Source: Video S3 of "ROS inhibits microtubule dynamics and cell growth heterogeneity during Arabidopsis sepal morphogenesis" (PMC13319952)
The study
The authors ask how reactive oxygen species affect microtubules and cell-to-cell differences in growth in developing Arabidopsis sepals. They compare wild type with ftsh4-5, a null mutant for a mitochondrial protease, known from earlier work to have raised reactive oxygen species and sepals of variable size and shape.

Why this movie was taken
To watch cortical microtubules directly in living sepal epidermis. Top row, wild type; bottom row, ftsh4-5; three panels each, apparently separate sepals. White signal is GFP-MBD, a microtubule-binding domain that labels microtubules. Panels are maximum projections of confocal stacks from dissected inflorescences, registered to reduce drift. The stage is probably floral stage 7, the last day of the authors' longer growth series; stage 5 is not excluded. One stack every 5 min; the printed clock, read as h:min, runs from 00:00 to 01:05. Scale bar 4 µm.

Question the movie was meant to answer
How do microtubule arrangement and turnover over about an hour compare between wild-type and ftsh4-5 sepal cells?

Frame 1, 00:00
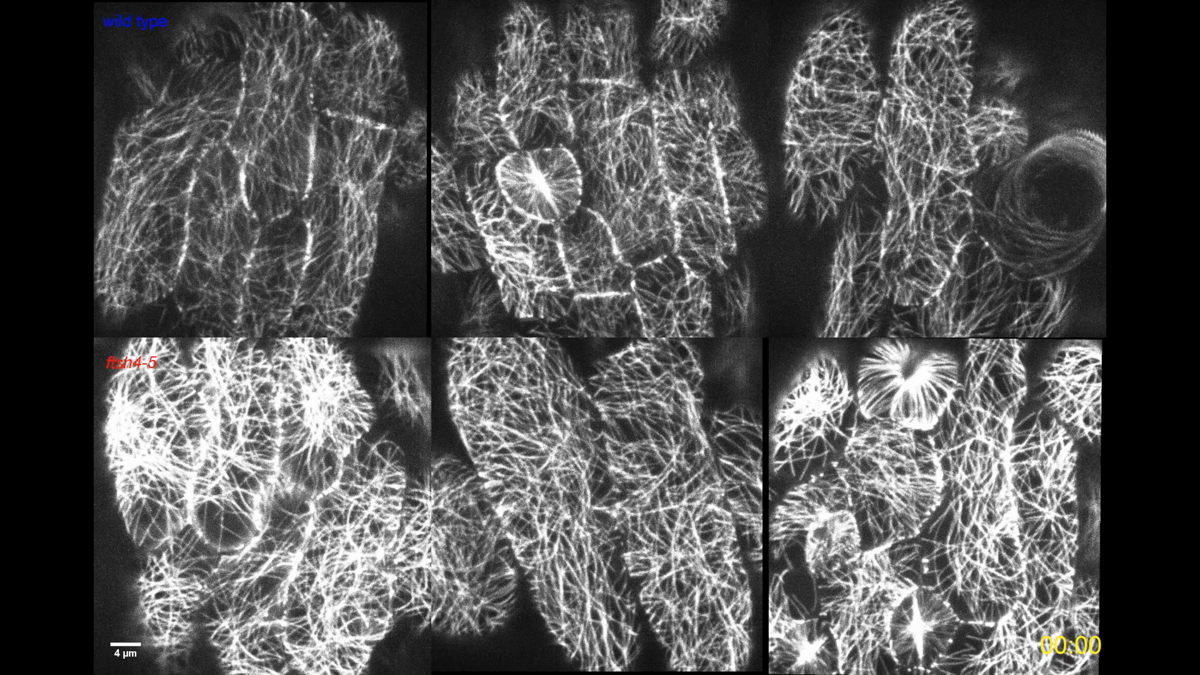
These are epidermal cells of young sepals, each lined beneath its plasma membrane by cortical microtubules. In plant cells generally, these polymers guide cellulose synthase, so aligned arrays make the wall stiffer along one axis and favour growth across it, while mixed orientations give weaker directional control. Arrays are remodelled by growth, shrinkage, severing and bundling. The movie asks whether losing FtsH4, known to raise reactive oxygen species, alters that organisation or turnover. At 5 min intervals it can show network rearrangement and strand persistence, but hardly single growing ends.

At the start, pavement cells of both genotypes hold interphase arrays, with no clear preprophase band or spindle. Wild-type cells carry fine, dense filaments, partly aligned lengthwise in some cells and crossing in others; dotted lines mark microtubules along side walls. Two ftsh4-5 sepals carry much brighter, criss-crossing strands that look thicker, although the strands that are not saturated are as wide as in wild type, about 0.4 µm, close to what the microscope can resolve. The third, with two long cells, carries finer strands, lengthwise only toward one end of one cell. Reporter level could cause the brightness, and MBD itself can bundle microtubules.

Specialised cells organise differently: round cells with microtubules radiating from a bright midline, probably young stomata, occur in both genotypes, and a wild-type cell with circumferential hoops is probably an outgrowing trichome.

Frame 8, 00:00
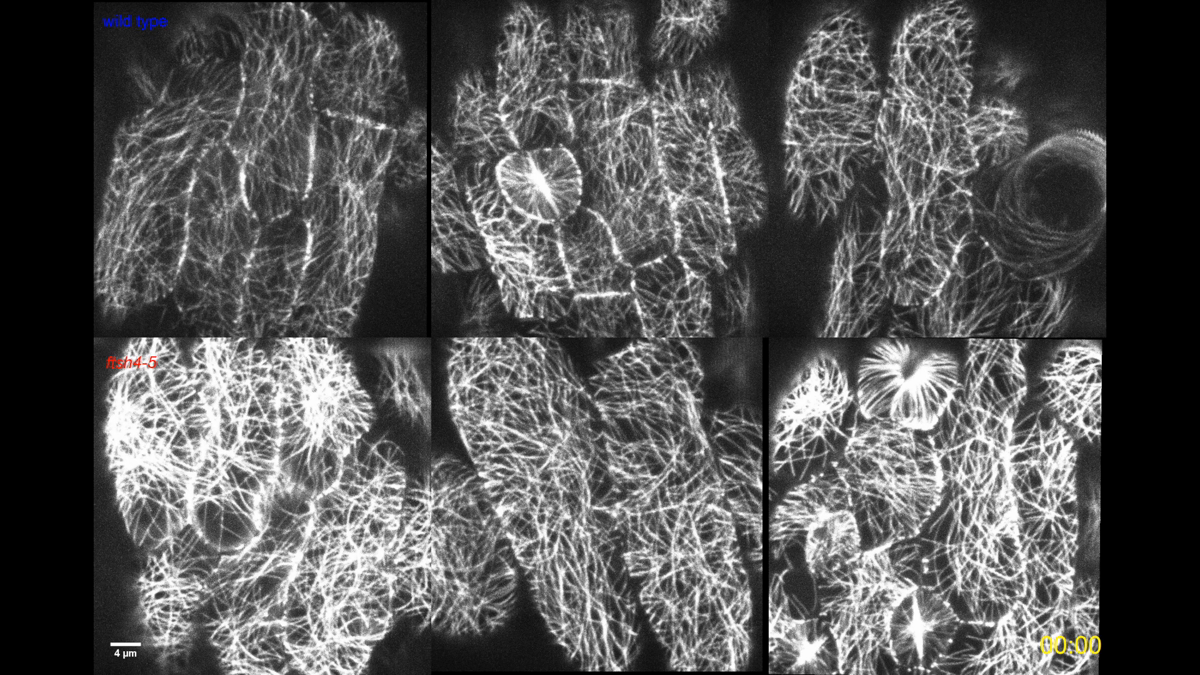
The microtubule arrays have not changed: the clock still reads 00:00, and the same filaments, crossings and side-wall dots are present in all six sepals, so this is almost certainly the same stack shown again. This says nothing about microtubule stability in either genotype.

In other Arabidopsis epidermal cells, growing microtubule ends advance by several micrometres per minute, so over a real 5 min step an end could travel many micrometres, a large part of a small cell. At least some single filaments should then differ, even where the array keeps its overall direction. The exact match here, including in the fine wild-type filaments, fits no elapsed time better than arrested turnover. The brighter, thicker-looking ftsh4-5 bundles therefore remain a difference in starting organisation or labelling, and whether they also last longer is still untested.

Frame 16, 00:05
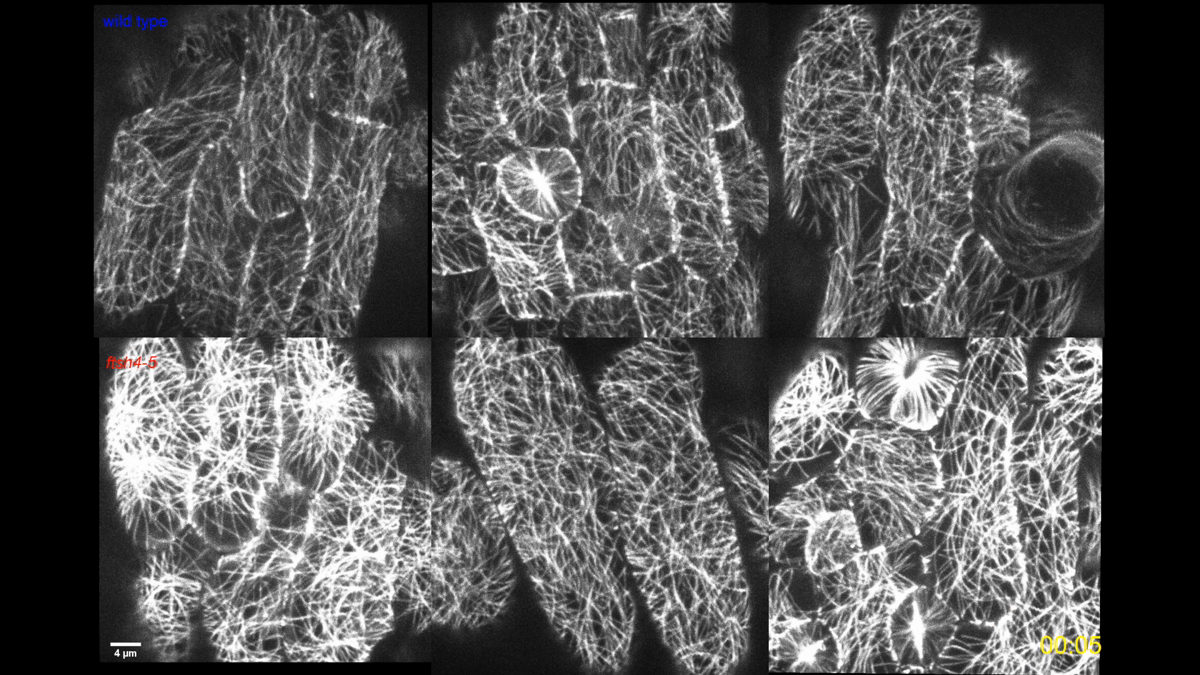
Cortical microtubules are turning over in both genotypes, but not equally in all cells. In this first real 5 min step most wild-type pavement strands no longer match, whereas in the crossed pavement cells of the two bright ftsh4-5 sepals many individual strands and their crossings are still in place among others that have changed. Growth, shrinkage and severing probably replace the rest, though sampling this sparse cannot separate them. Slower turnover would explain the retained strands; a high reporter level could stabilise them too.

The ftsh4-5 arrays are not frozen, and the third mutant sepal behaves like wild type: few strands in its two long cells match, and the lengthwise order at one end of one cell weakens slightly. In the mutant sepal with several stomata, the bright beaded line between two tall cells persists, but it marks side-wall microtubules where the cells meet.

The radial arrays of the probable young stomata persist in both genotypes, consistent with more strongly anchored or continually renewed organisation.

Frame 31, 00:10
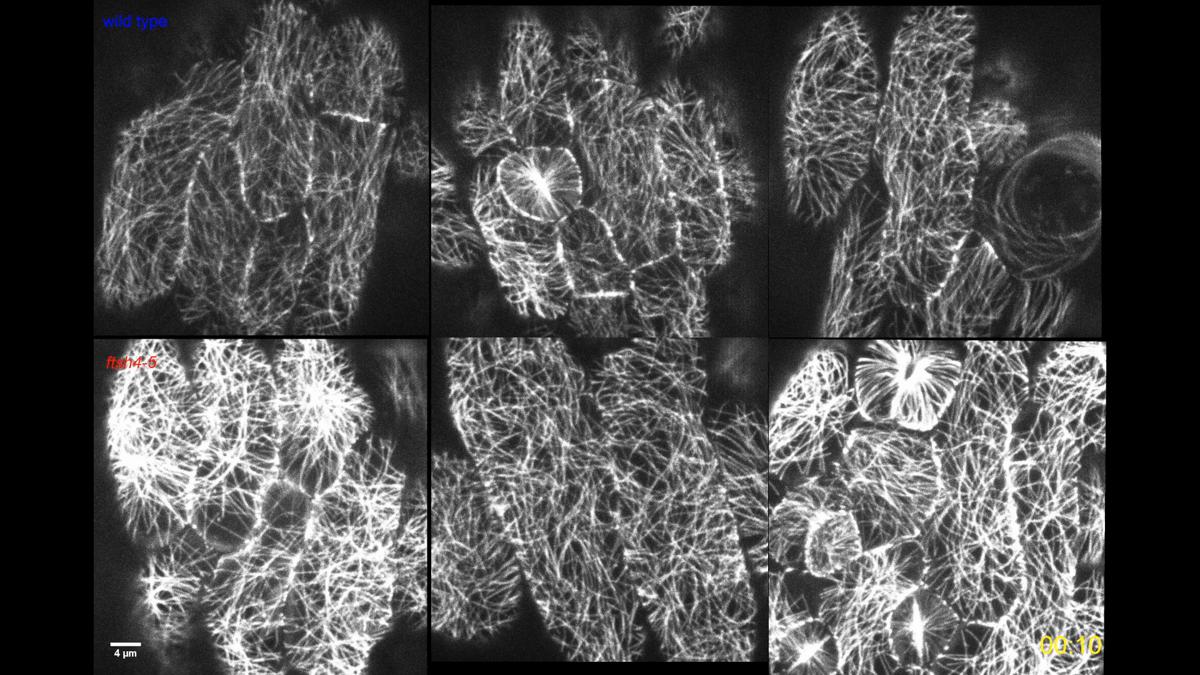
Single cortical microtubules are again being replaced in both genotypes, faster in some cells than in others. In the bright ftsh4-5 sepals, the crossed pavement cells keep many strands over this second 5 min step, and some can be followed since 00:00; in wild type few strands last 5 min and hardly any 10. In the ftsh4-5 sepal with two long cells, most strands are replaced and the mesh becomes more evenly crossed, with the lengthwise order at one end of one cell weaker than at the start. That suggests array order is being lost there, although these cells also nearly touch now, so a change of captured depth may contribute.

Specialised cells hold their geometry: the probable young stomata keep radial arrays around their midlines, and the probable wild-type trichome keeps its hoops. Such geometry can persist even as its polymers turn over.

The wild-type side-wall dots thin out and peripheral cells drop away, so captured depth probably shifted and apparent losses overstate turnover.

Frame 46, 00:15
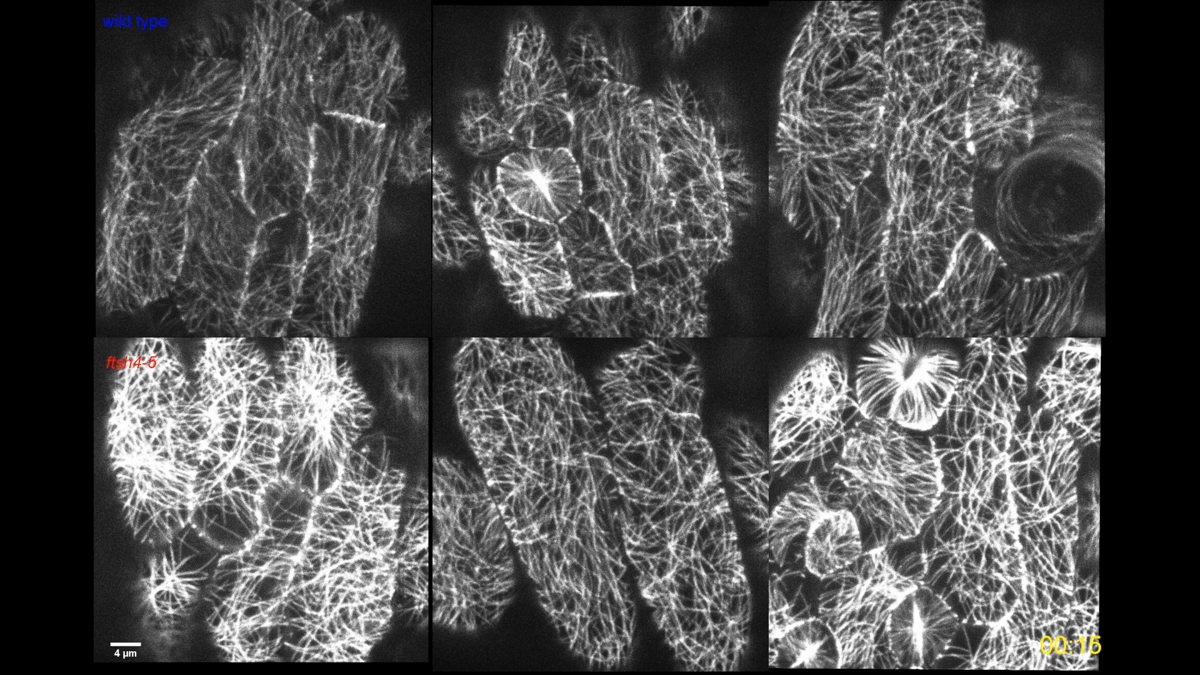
Cortical microtubules keep turning over in both genotypes, with the same contrast between cells: the crossed meshes of the two bright ftsh4-5 sepals retain many strands, while wild-type pavement cells and the two long mutant cells replace most of theirs. Retention across three successive steps makes a chance match unlikely and points to slower turnover in those cells, for a reason the movie does not report.

The long mutant cells stay mostly crossed, one slightly more lengthwise than at 00:10. The gap between them has reopened, which fits a shift in captured depth, yet order has not returned to its level at 00:00 in the upper parts, so the mesh there has probably been remodelled.

The wild-type sepal with the probable trichome shows more of its neighbouring cells' surfaces and brighter side-wall microtubules. All of this at once suggests a new focal depth or slight tissue movement rather than growth or polymerisation within 5 min.

Radial arrays around the stomatal midlines persist in both genotypes, so cell-type geometry outlasts the general mesh's individual strands.

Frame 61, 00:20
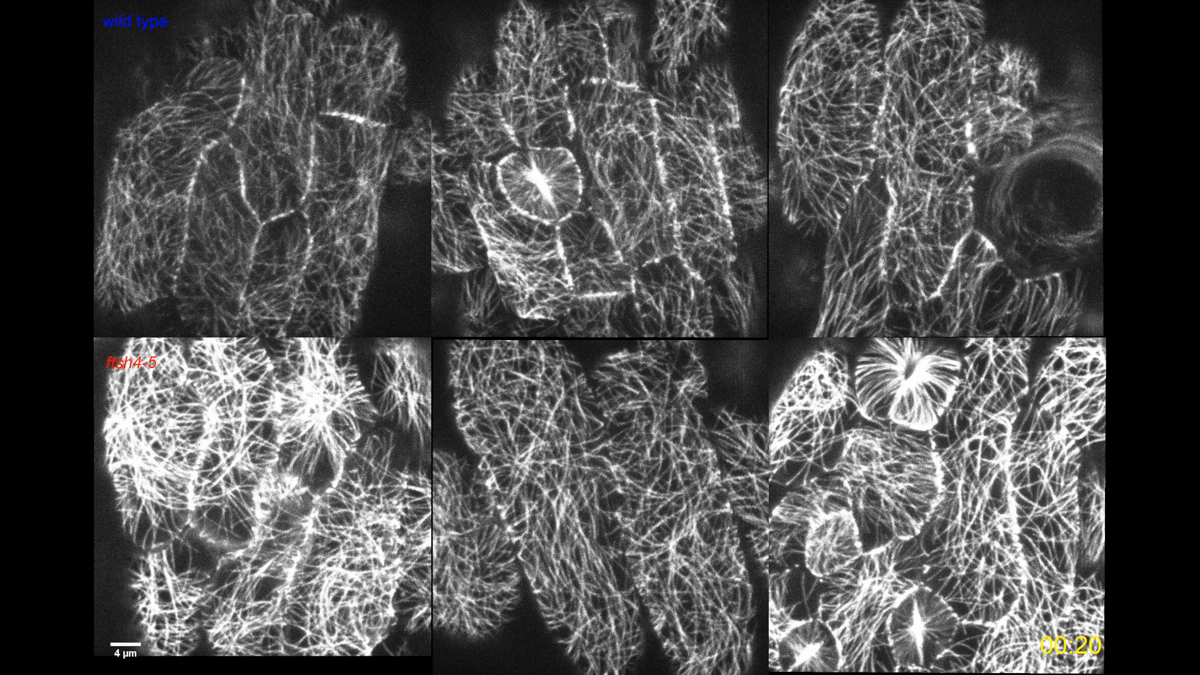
A conspicuous ftsh4-5 bundle outlasts this step: in the brightest mutant sepal, the long arc curving through an upper cell is still in place at 00:20, with several of its side branches, although captured depth has changed around it. Many neighbouring strands in that cell also match, so part of its crossed mesh is long-lived. Next to it, a domed cell whose strands radiate from a bright centre replaces most of them, so stability differs between cells of one sepal.

The small mutant starburst becomes a broader patch of long and crossing filaments, so it was probably the top of a domed cell rather than a focused organising centre; plant cells lack centrosomes. Several sepals show more cell surface or side wall at once, fitting a deeper sample.

In the two long mutant cells, strands are still being replaced, and the oblique order at one end of one cell has dissolved into a mesh without a preferred direction.

Stomatal arrays remain radial despite changes in individual strands. In guard cells generally, such arrays guide the radial cellulose needed for pore opening.

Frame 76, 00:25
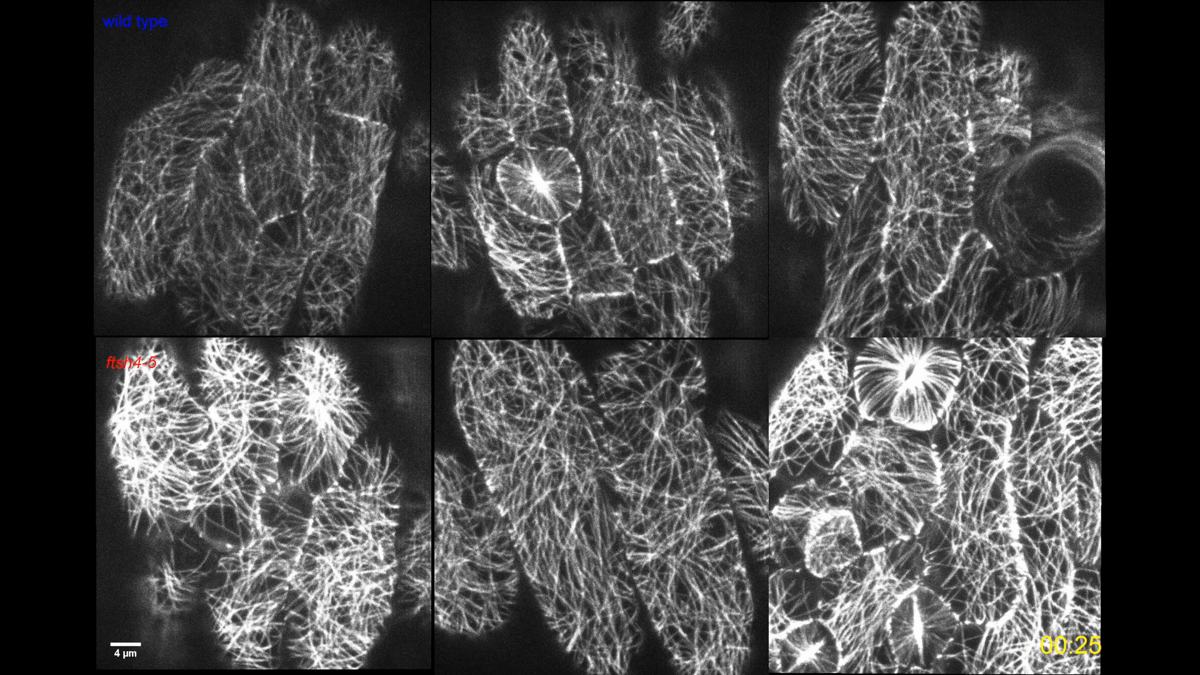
The long arc in the brightest ftsh4-5 sepal can still be followed, though it now looks thinner and partly interrupted, and many crossed strands around it also persist. Single strands elsewhere, including most wild-type ones, keep being replaced. The arc has therefore lasted at least 10 min, longer than almost any strand in the wild-type cells.

The same sepal is now sampled nearer the outer surface: the broad patch at its lower edge shrinks back to a small starburst, a peripheral cell drops out and dark gaps reopen between neighbours. Turgor probably makes these cells bulge, so a shallower stack catches their crowns but misses the junctions between them. Persistence of strands through this shift makes depth an unlikely reason for their survival.

In the two long mutant cells, order returns in a new direction. The end of one that held crosswise-oblique strands at 00:00 now has weakly steep ones, and the lower part of the other is strongly lengthwise. New strands at a different angle have probably replaced the old.

Stomatal arrays stay radial in both genotypes.

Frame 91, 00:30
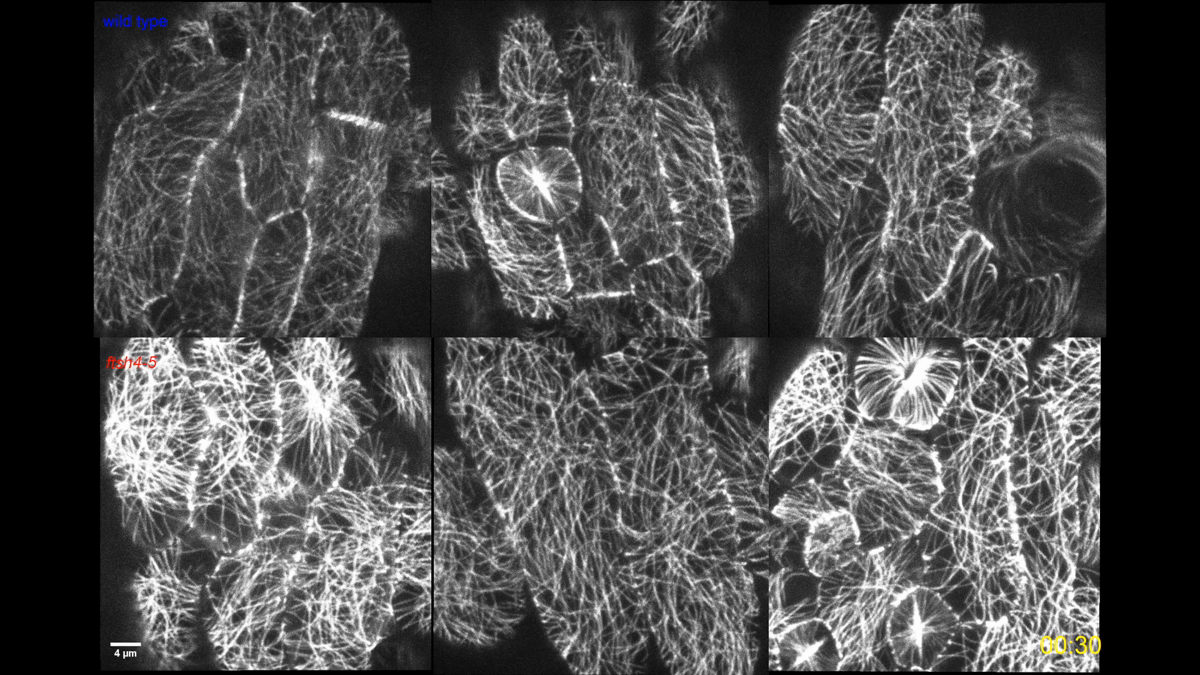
A wild-type pavement cell has brought its microtubules into line: in the sepal with one stoma, the narrow cell on the far side from the stoma, a crossed mesh at the start, now carries largely parallel oblique strands. A pavement cell beside the stoma has also become more parallel. Encounters between growing microtubules, with severing of discordant ones, are a probable cause.

Turnover differs too. In the steadier mutant sepal with several stomata, the crossed strands of the tall cells are retained better over 5 min than in most cells of this wild type, although both sepals keep nearly fixed outlines. This supports slower turnover in part of the mutant mesh. Radial stomatal arrays and beaded junctions persist in both.

Elsewhere the stack probably reaches deeper between bulging cells: the first wild-type sepal gains long side-wall junctions, the gap between the long mutant cells closes, and the small starburst broadens again. One wild-type end wall resolves into short parallel strokes, probably microtubules running down the wall, which supports reading the junction dots as side-wall microtubules seen nearly end-on.

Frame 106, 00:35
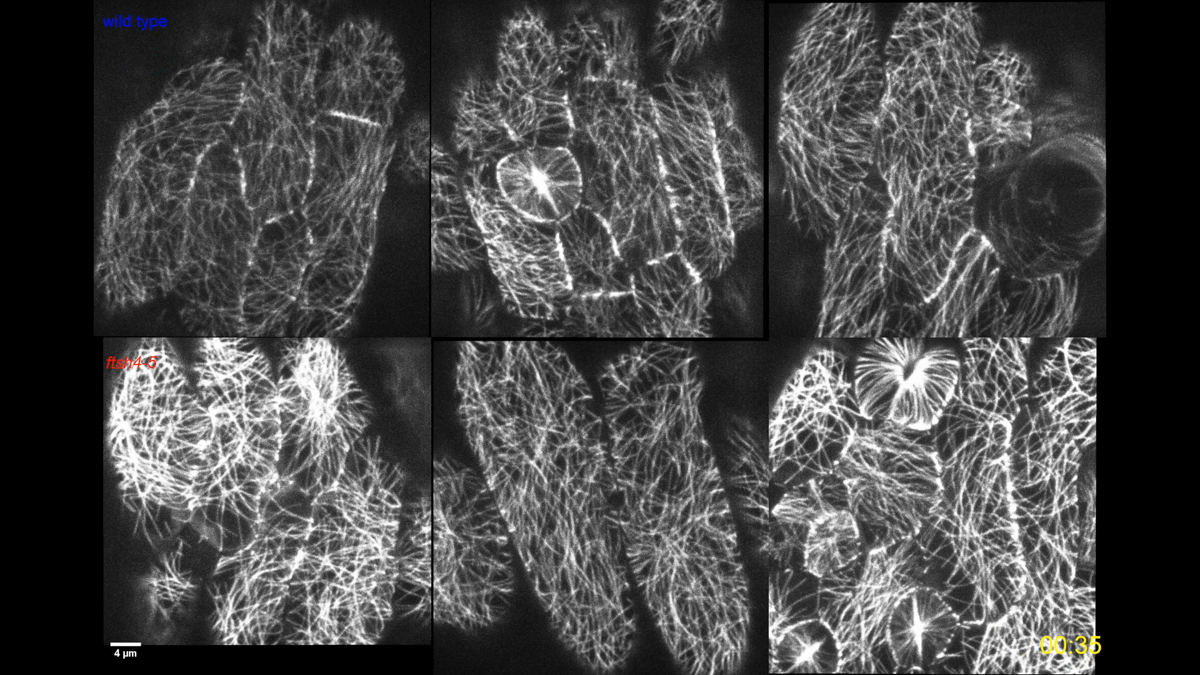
The two long ftsh4-5 cells are becoming more aligned by remodelling their arrays. Lengthwise order now extends into the upper part of one cell, which was mostly crossed from 00:10 to 00:20, and the other also gains steep strands. The gap between them has reopened, so a shallower sample may favour the view of aligned strands on the outer face. Depth cannot be the whole cause: an equally wide gap at 00:15 came with much less order, and at one end of the second cell the preferred direction has turned from crosswise-oblique to steep since then.

Because most strands there are replaced within 5 min, new order can arise through selective survival or nucleation of polymers in the favoured direction. The crossed mesh of the bright mutant sepals, which keeps many strands, shows no comparable gain.

A shallower sample fits the other sepals: junction dots thin in the first wild type, its end-wall strokes shrink to a narrow line, and the bright mutant's starburst contracts again. Stomatal arrays stay radial.

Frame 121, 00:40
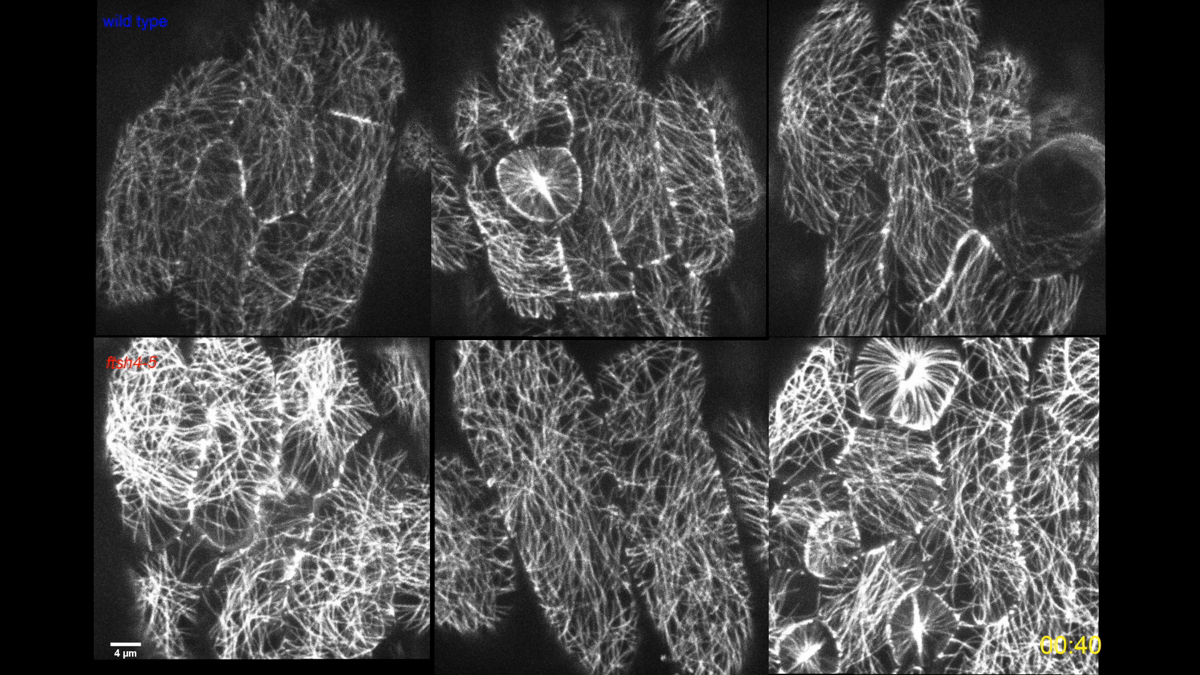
Individual cortical microtubules continue to be replaced in both genotypes, and a wild-type array is reorganising. In the cell bordering the probable trichome, the lower half, a crossed mesh at 00:25, now carries more parallel lengthwise strands, while the upper half stays mixed. Order is thus set locally within a cell. Mechanical stress around an outgrowing trichome is one possible cue, but the movie does not report stress.

The long ftsh4-5 cells keep the order they gained, with steep strands in both.

In the bright mutant sepal, junctions sharpen, a peripheral cell appears and the starburst broadens, suggesting a deeper sample, whereas wild-type junction dots thin. Even across this depth change, many crossed strands in its upper cells remain in place. A few intense knots persist as well; the largest lies along the wall between two lower cells, so side-wall microtubules probably account for it. The surviving crossed strands are therefore the better evidence for slow turnover.

Stomatal arrays remain radial in both genotypes.

